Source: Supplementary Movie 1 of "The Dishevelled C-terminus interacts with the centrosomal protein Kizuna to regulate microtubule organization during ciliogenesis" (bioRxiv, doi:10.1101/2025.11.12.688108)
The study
The authors use Xenopus laevis embryos to test what the centrosomal protein Kizuna, and its binding to Dishevelled (Dvl/Dsh), do in ciliated cells.

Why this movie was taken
To film multiciliated cells in the epidermis of living, anaesthetised stage 30 embryos after morpholino (MO) knockdown. Kizuna MO was injected into the V1.1 blastomere at the 8-cell stage. Four conditions are labelled: control MO (top left), Kizuna MO (top right), Kizuna MO + GFP-Kizuna-WT (bottom left) and Kizuna MO + GFP-Kizuna-ΔDsh (bottom right; apparently the paper's ΔDvl mutant, lacking the Dvl-binding residues 76–129). Labels spell it "Kizuan MO". Each condition has two greyscale views: membrane RFP (mb-RFP, left), outlining cells and cilia, and apparently the GFP channel (right), reporting the GFP-Kizuna protein where one was added. The caption says membrane-GFP, but the frames say mb-RFP. Spinning-disk confocal; one frame every 100 ms; no clock or scale bar; the file repeats frames.

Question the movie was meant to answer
How do the cilia of multiciliated cells look and move in each condition, and where is each GFP-Kizuna protein?

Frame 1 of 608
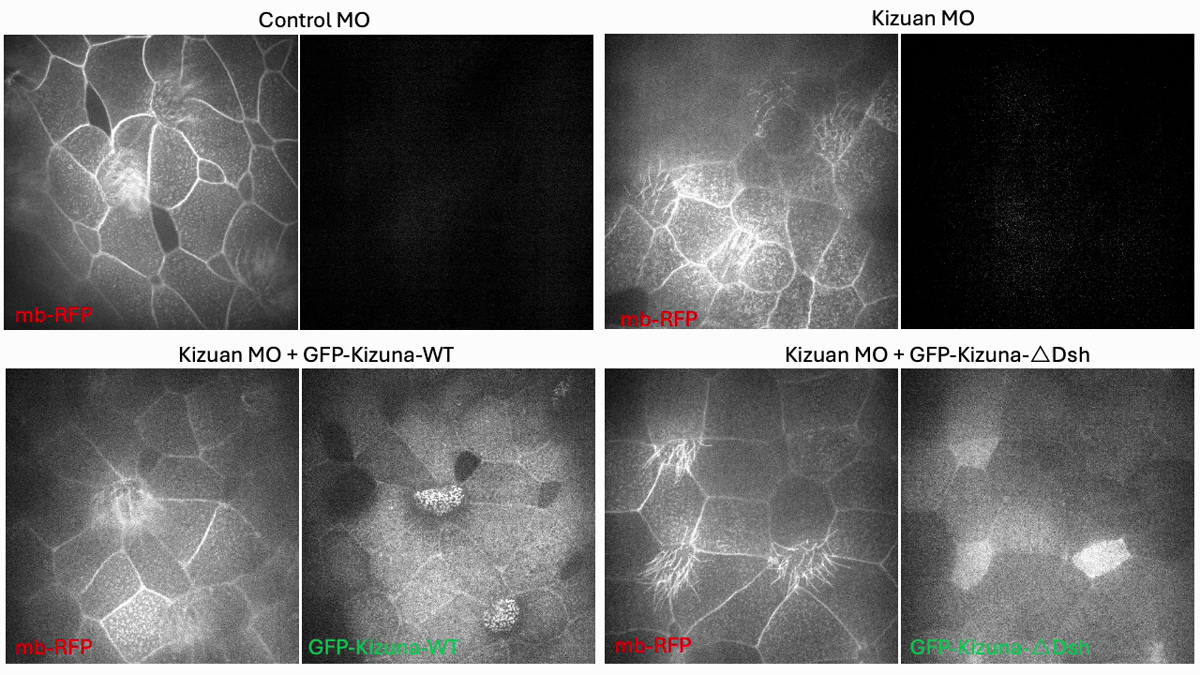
The embryo's epidermis is a mosaic of mucus-secreting goblet cells and scattered multiciliated cells, each normally carrying about 150 motile cilia that beat at about 15 Hz in other work (PMC10482390). Every cilium grows from a basal body docked at the apical surface, and dynein-driven bending of aligned cilia sweeps fluid over the skin. In other work, Dishevelled sits beside the basal body along its rootlet (PMC4741028) and supports docking and polarity. The experiment asks whether Kizuna, and its Dishevelled-binding region, are needed for this machinery to work.

Control multiciliated cells carry tufts smeared into a haze, as expected if cilia move far within one exposure; the ciliated cells given wild-type Kizuna look similar. Knockdown cells still grow cilia, but these resolve as separate, splayed filaments, only a few tens per cell in focus, and most sharply in the three ΔDsh cells. These cilia are probably slow or still, though one image cannot show motion.

GFP-Kizuna-WT concentrates in dense puncta across the apical face of two multiciliated cells, and more sparsely in a third at the edge of the field. This pattern fits basal bodies, with weaker diffuse signal in neighbours. GFP-Kizuna-ΔDsh instead fills the three ciliated cells almost evenly, without obvious puncta. The mutant protein is therefore present, but seems not to concentrate at basal bodies, suggesting that this region helps recruit or hold Kizuna there.

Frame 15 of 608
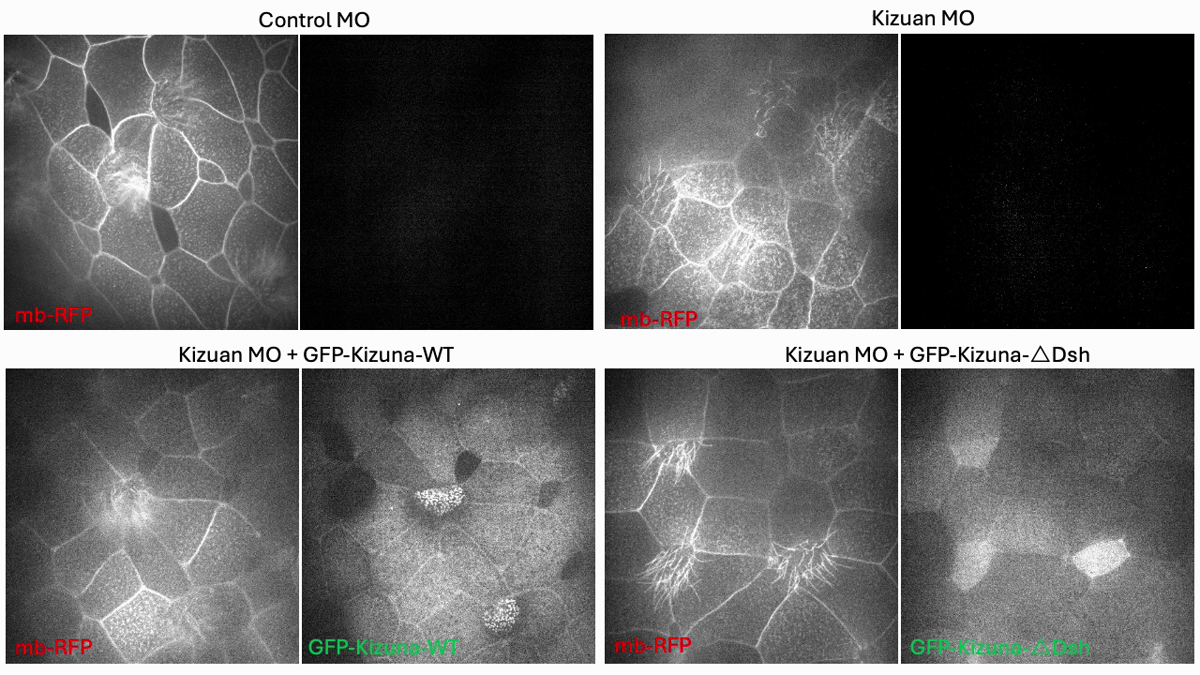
Control cilia are beating: about 0.2 s on, two new images into the movie, the haze and streaks over each tuft have rearranged while the surrounding cell borders hold their places. The tufts with wild-type Kizuna also change their streaked outlines, so their cilia keep moving despite the knockdown. At about 15 Hz in other work (PMC10482390), a cilium completes more than one cycle between images 100 ms apart, so beat frequency cannot be read from these shapes.

The knockdown cilia do not beat. On the left-hand, top and upper right-hand cells the same filaments keep the same bends and tip positions, including one hooked into a loop, and they change no more than the image noise over nearby cell bodies. The three ΔDsh tufts are equally still. This supports the first note: separate, sharp filaments are what immobile cilia should look like, and passing fluid does not visibly sway them either.

GFP-Kizuna-WT stays in its apical puncta and ΔDsh stays diffuse. Together, the patterns fit but do not prove that Kizuna must bind Dishevelled at basal bodies for normal beating.

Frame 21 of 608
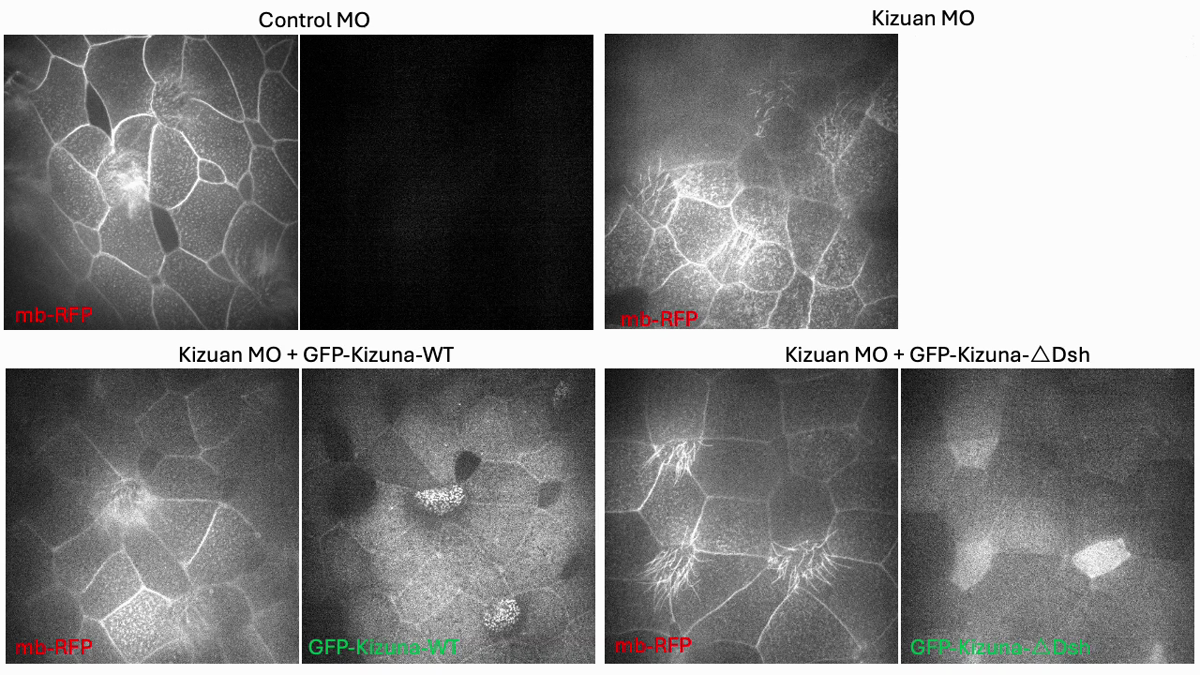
The conditions now separate into two groups: control and wild-type-rescued cilia beat, while knockdown and ΔDsh cilia stand still. In the single 100 ms step since the last note, haze and streaks over the control tufts rearrange again within fixed cell borders, and the main tuft with wild-type Kizuna goes from streaked to more rounded and hazy, as expected if its cilia were caught at another point in their stroke.

Every resolved knockdown cilium, on the left-hand cell as well as on the top and upper right-hand ones, keeps its shape, as do the splayed filaments of the three ΔDsh tufts. If dynein were driving even weak or uncoordinated strokes, some of these filaments should have changed pose; none visibly does. The cilia seem stiff and unpowered rather than merely out of step.

GFP-Kizuna-WT remains punctate and ΔDsh diffuse. The knockdown GFP view has dropped out of the movie, which is not a loss of protein.

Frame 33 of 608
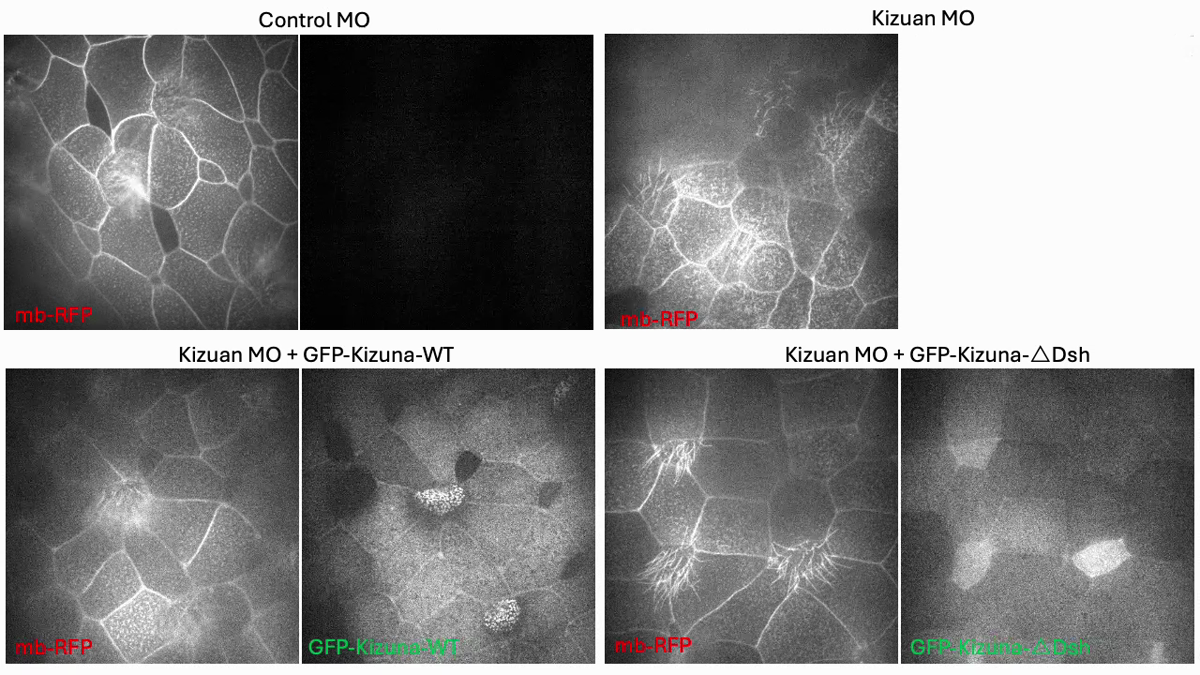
The control cilia go through more of their stroke. In the central control cell, the diffuse tuft condenses into a bright streak leaning to one side, as expected if many cilia line up at a similar point in their cycle. Such shared bending needs basal bodies that point the same way, which in other work depends partly on Dishevelled; this movie shows the beat, not the orientation.

The main tuft with wild-type Kizuna also redistributes its haze and filaments, while the GFP-Kizuna-WT puncta keep their pattern. The cilia therefore seem to move above a base that stays put, fitting Kizuna at basal bodies anchored in the cell cortex, although the two views are not clearly simultaneous: the same cells sit in different places in them.

Cilia on all the knockdown cells keep their curvature, and the three ΔDsh tufts keep their filaments and diffuse Kizuna. Losing Kizuna thus looks as severe here as replacing it with the mutant, and nothing suggests that the mutant restores beating.

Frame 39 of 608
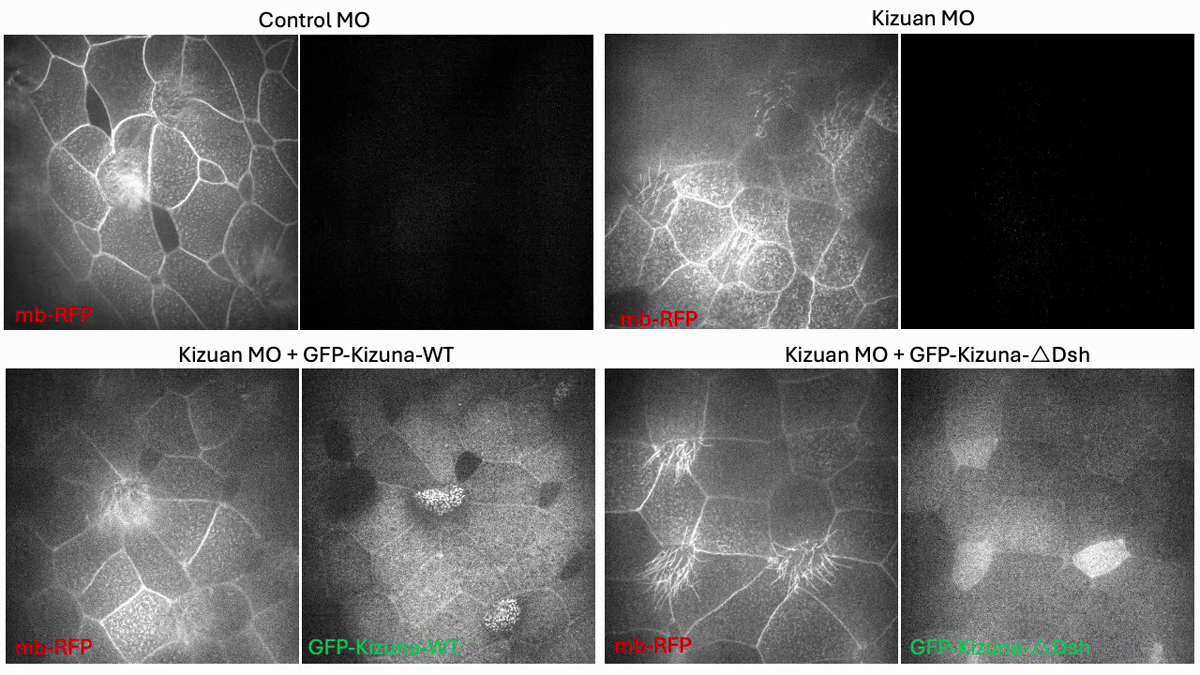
The control and wild-type-rescued cilia have moved to another part of their beat in one 100 ms step. The leaning streak on the central control cell gives way to a rounded haze, so its cilia no longer line up at that pose. The cilia with wild-type Kizuna regroup, their streaks drawing in from one side toward the middle of the tuft. In other work these cilia beat about 15 times per second (PMC10482390), so images 100 ms apart fall more than a whole cycle apart; the change shows motion but not the direction of the working stroke.

The knockdown and ΔDsh filaments do not change. A cilium beating at even a few strokes per second would be caught in a different pose from image to image, so these are stalled rather than slow.

The knockdown GFP view returns almost black, with only faint specks that are probably noise. The WT puncta and the diffuse ΔDsh signal, both unchanged, therefore report mainly added protein rather than tissue autofluorescence, provided the imaging settings match.

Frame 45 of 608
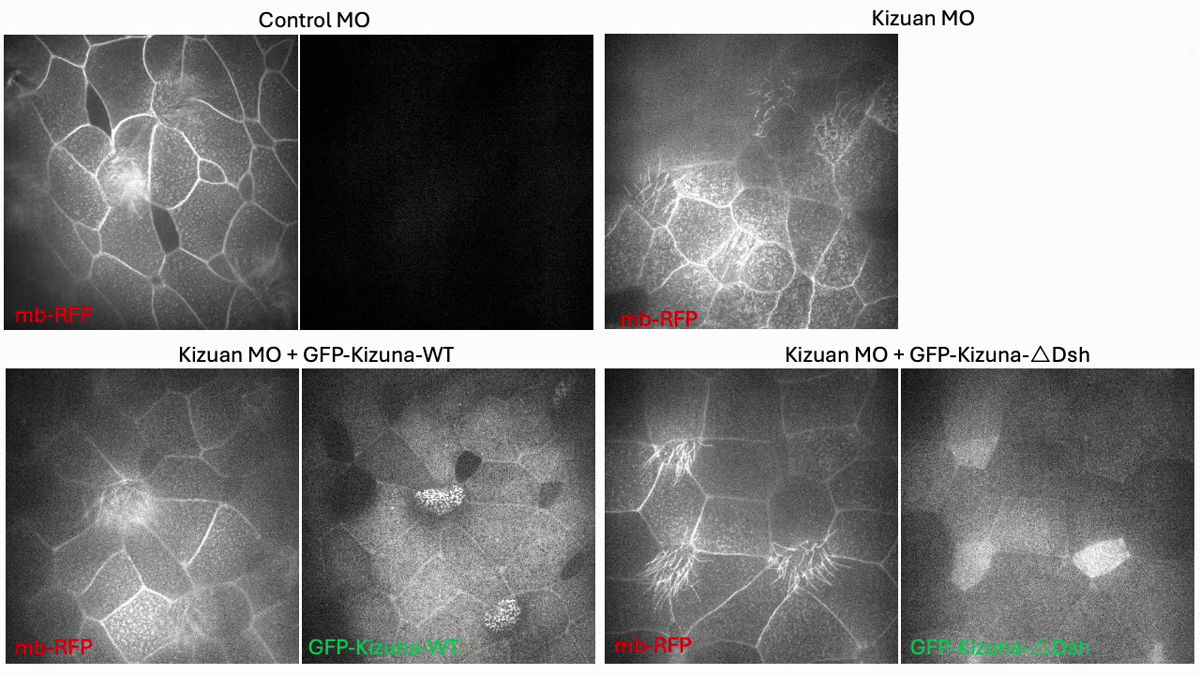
The cilia with wild-type Kizuna keep beating, while those of the knockdown and ΔDsh cells stay stalled. The streaks in the main wild-type tuft blur into a rounder haze with one strand held out at its side, probably because its cilia are now at different phases of the stroke. Its GFP-Kizuna-WT puncta keep their pattern. The rounded haze on the central control cell loosens and spreads, again without any movement of the cell borders.

The ΔDsh cells add a useful comparison: the right-hand cell is clearly brighter in GFP-Kizuna-ΔDsh than the other two, yet the filaments on all three hold the same splayed pose. Too little mutant protein is therefore an unlikely reason for failed rescue, although excess protein could itself be harmful, and three cells are few.

The knockdown cilia show no change that needs either bending or a focus shift to explain it. The missing knockdown GFP view is again a gap in the movie, not a change in the cells.

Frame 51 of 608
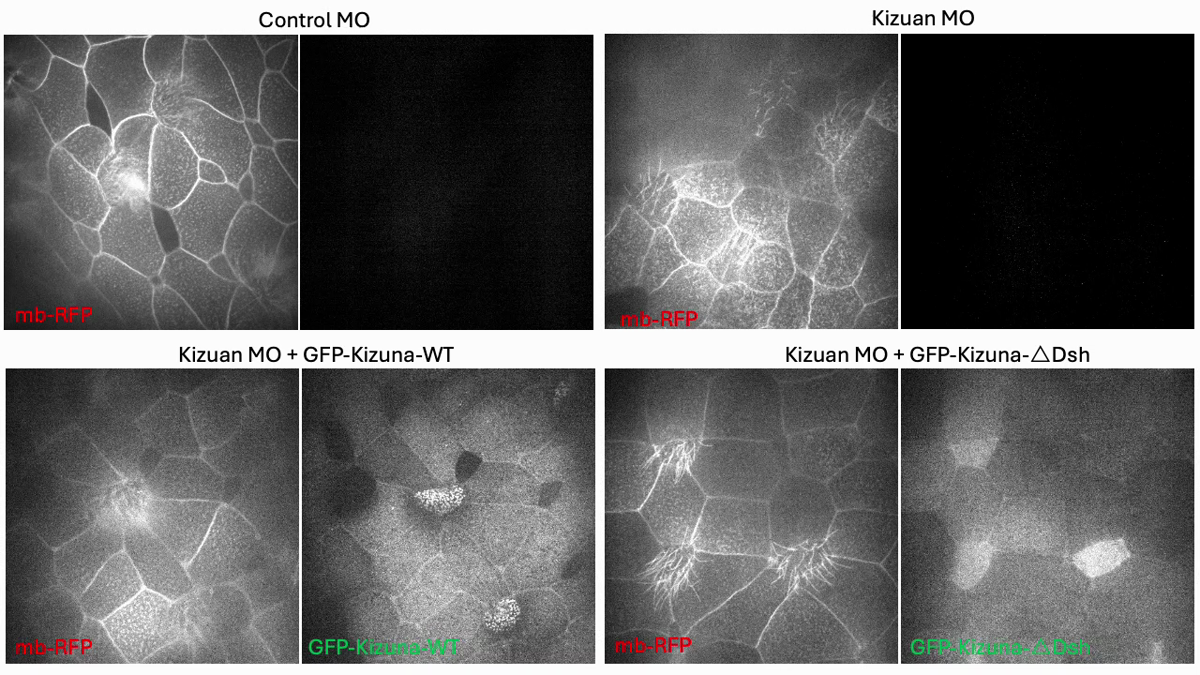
The control and wild-type-rescued cilia advance to another part of their beat, while the knockdown and ΔDsh cilia again do nothing. The haze over the central control cell gathers into a bright patch on one side, as if more cilia now share a similar pose, and the streaks in the main wild-type tuft regroup within its haze above an unchanged field of GFP-Kizuna-WT puncta. These changes come in a single new 100 ms image, so sampling hides the stroke in between.

On the left-hand knockdown cell the outstretched cilia stay outstretched, with the same crossings and the same tips against the neighbouring borders. They do not even sway, so there is no sign of fluid drag from nearby active cells.

Knockdown alone and knockdown with ΔDsh therefore look equally still. The simplest reading is that the mutant fails to replace Kizuna; these images give no reason to think it does extra harm.

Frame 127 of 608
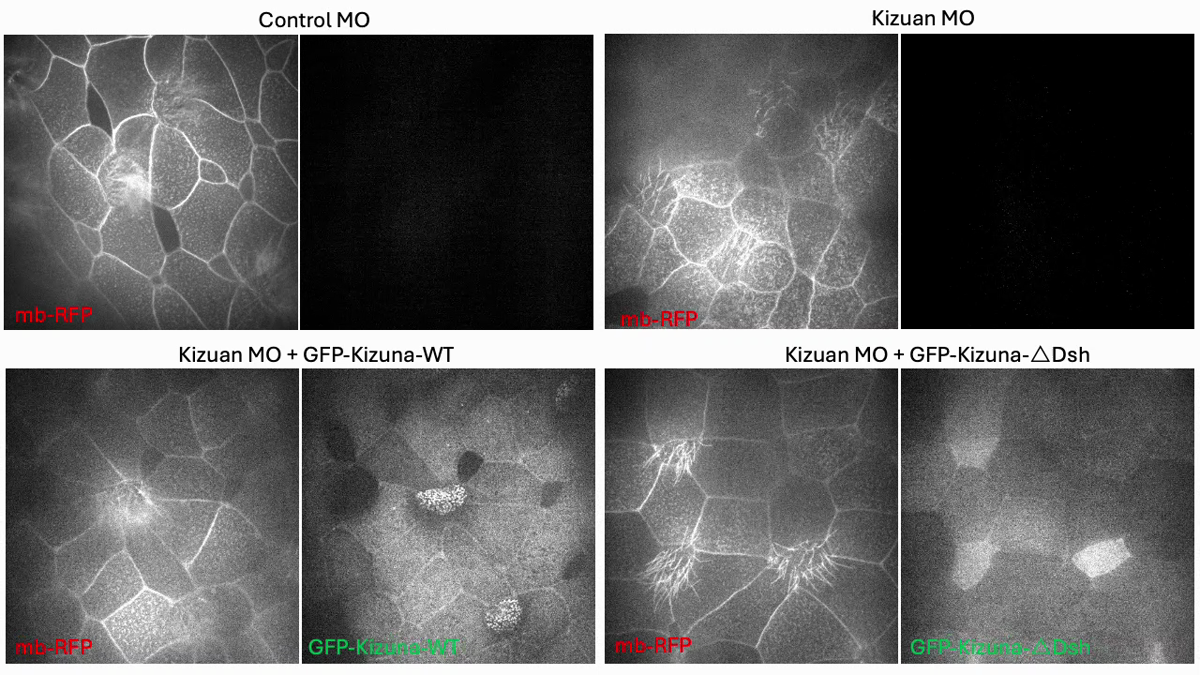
The active cilia keep cycling while the knockdown and ΔDsh cilia stay stalled, now over a further 1.2 s or so. Haze on the central control cell switches between compact patches and looser streaks, and the main wild-type tuft alternates between streaks and a blurred dome, here with a bright bundle of cilia lying along one border, so beating is sustained rather than a brief burst.

The knockdown and ΔDsh filaments remain sharp and unmoved. A fast beat sampled at the same phase each time could look frozen, but it should still blur within an exposure; sharp filaments therefore favour real immobility. Whether their motors, axonemes or bases fail is not visible.

GFP-Kizuna-WT stays clustered in puncta, and ΔDsh shows no gradual build-up there. The mutant's diffuse pattern is thus probably a steady distribution, though this says nothing about how fast molecules exchange.

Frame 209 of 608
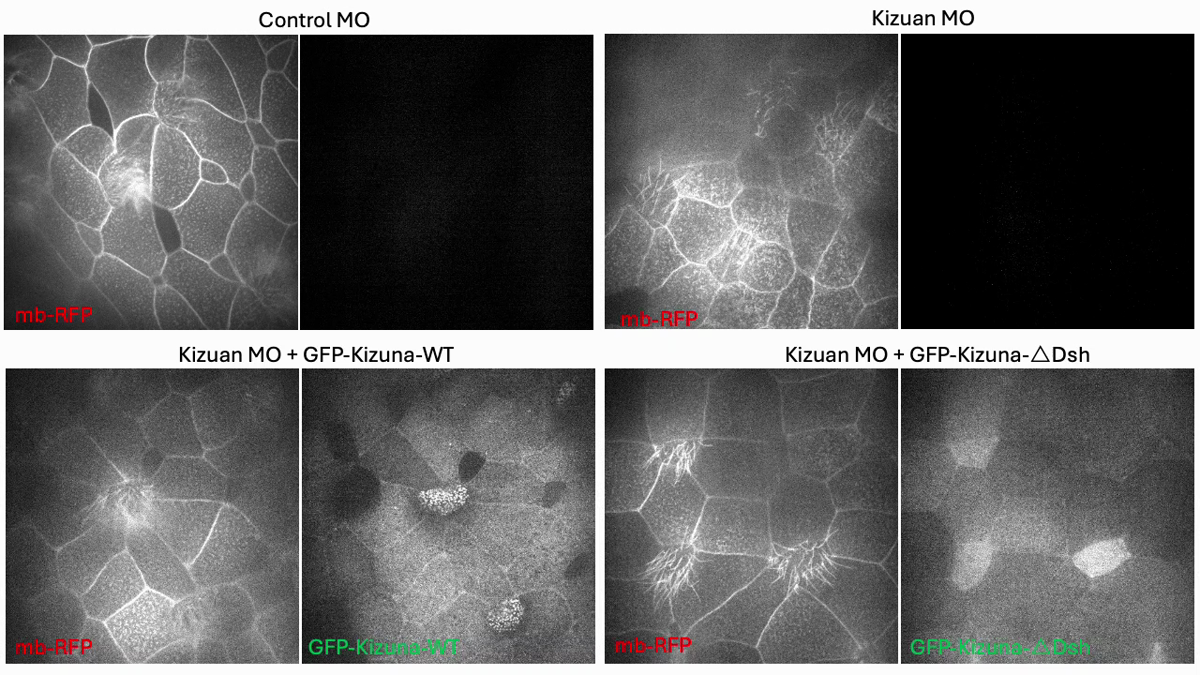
The control and wild-type-rescued cilia go on beating without sign of fatigue, while the knockdown and ΔDsh tufts remain stalled. The haze of the central control tuft is broader than its streak in frame 33 but reaches over the same side of the cell, which fits cilia sharing an orientation. The main wild-type tuft opens into a fan. A second hazy, shifting tuft lies over the other large punctate cell, and fainter moving haze marks the sparse punctate cell at the edge, so rescue is not confined to one cell.

GFP-Kizuna-WT shows where the protein can collect: ciliated cells hold dense puncta, whereas neighbours carry mostly diffuse protein with a few fixed specks, perhaps ordinary centrosomes. This fits Kizuna concentrating where basal bodies are abundant, though no basal body marker confirms it. One side of the puncta field in the lower large cell has dimmed, while the central cell's field is unchanged, so a slight move out of focus is likelier than a general loss. GFP-Kizuna-ΔDsh remains diffuse even in ciliated cells, so bearing cilia is not enough to concentrate it.

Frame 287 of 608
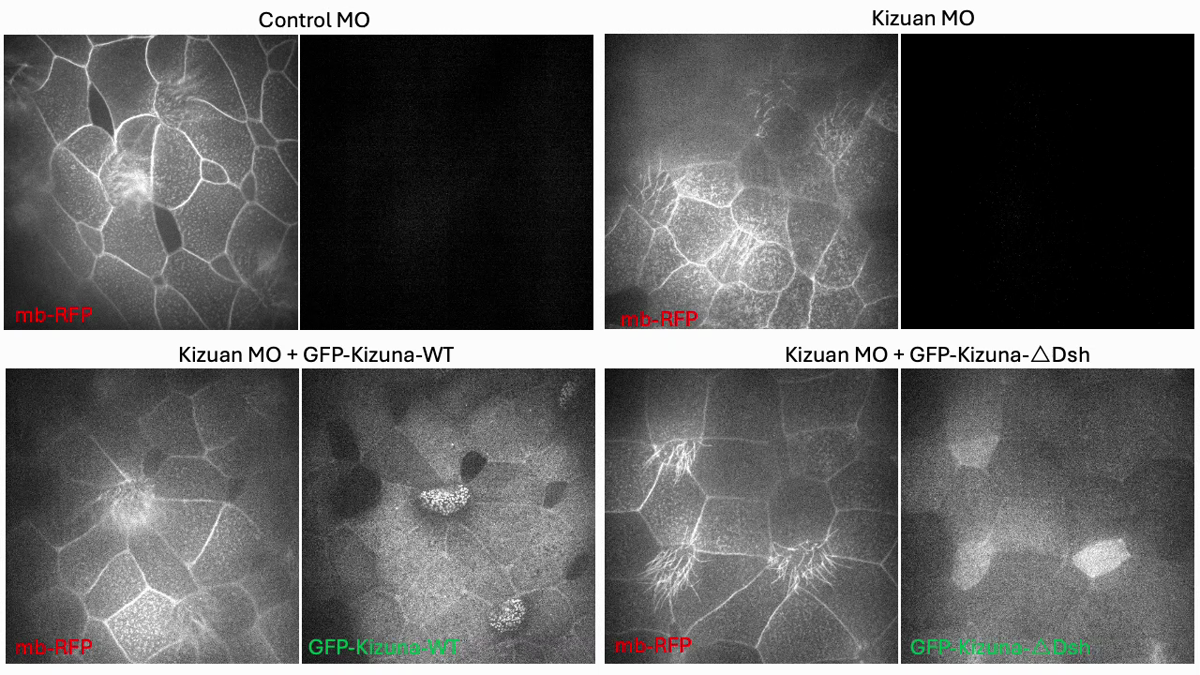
The control and wild-type-rescued cilia keep moving from one part of the stroke to another. The haze over the central control cell breaks into looser rays, and the main wild-type tuft closes from a fan into a rounded dome, while the cells below only creep along with a slow drift of the whole field. Knockdown and ΔDsh filaments are unchanged, so nothing suggests delayed recovery in these cells.

The unchanged diffuse pattern of the mutant raises another explanation. If basal bodies had failed to dock, they might lie deeper in the cell, where ΔDsh puncta would be out of focus. However, these cells bear tens of cilia at the surface, each of which needs a docked basal body, and their borders are fairly sharp. At least some basal bodies should therefore be near this plane, favouring weak recruitment or retention of ΔDsh, although a basal body marker is needed to settle it. GFP-Kizuna-WT keeps its puncta in the cells whose cilia beat.

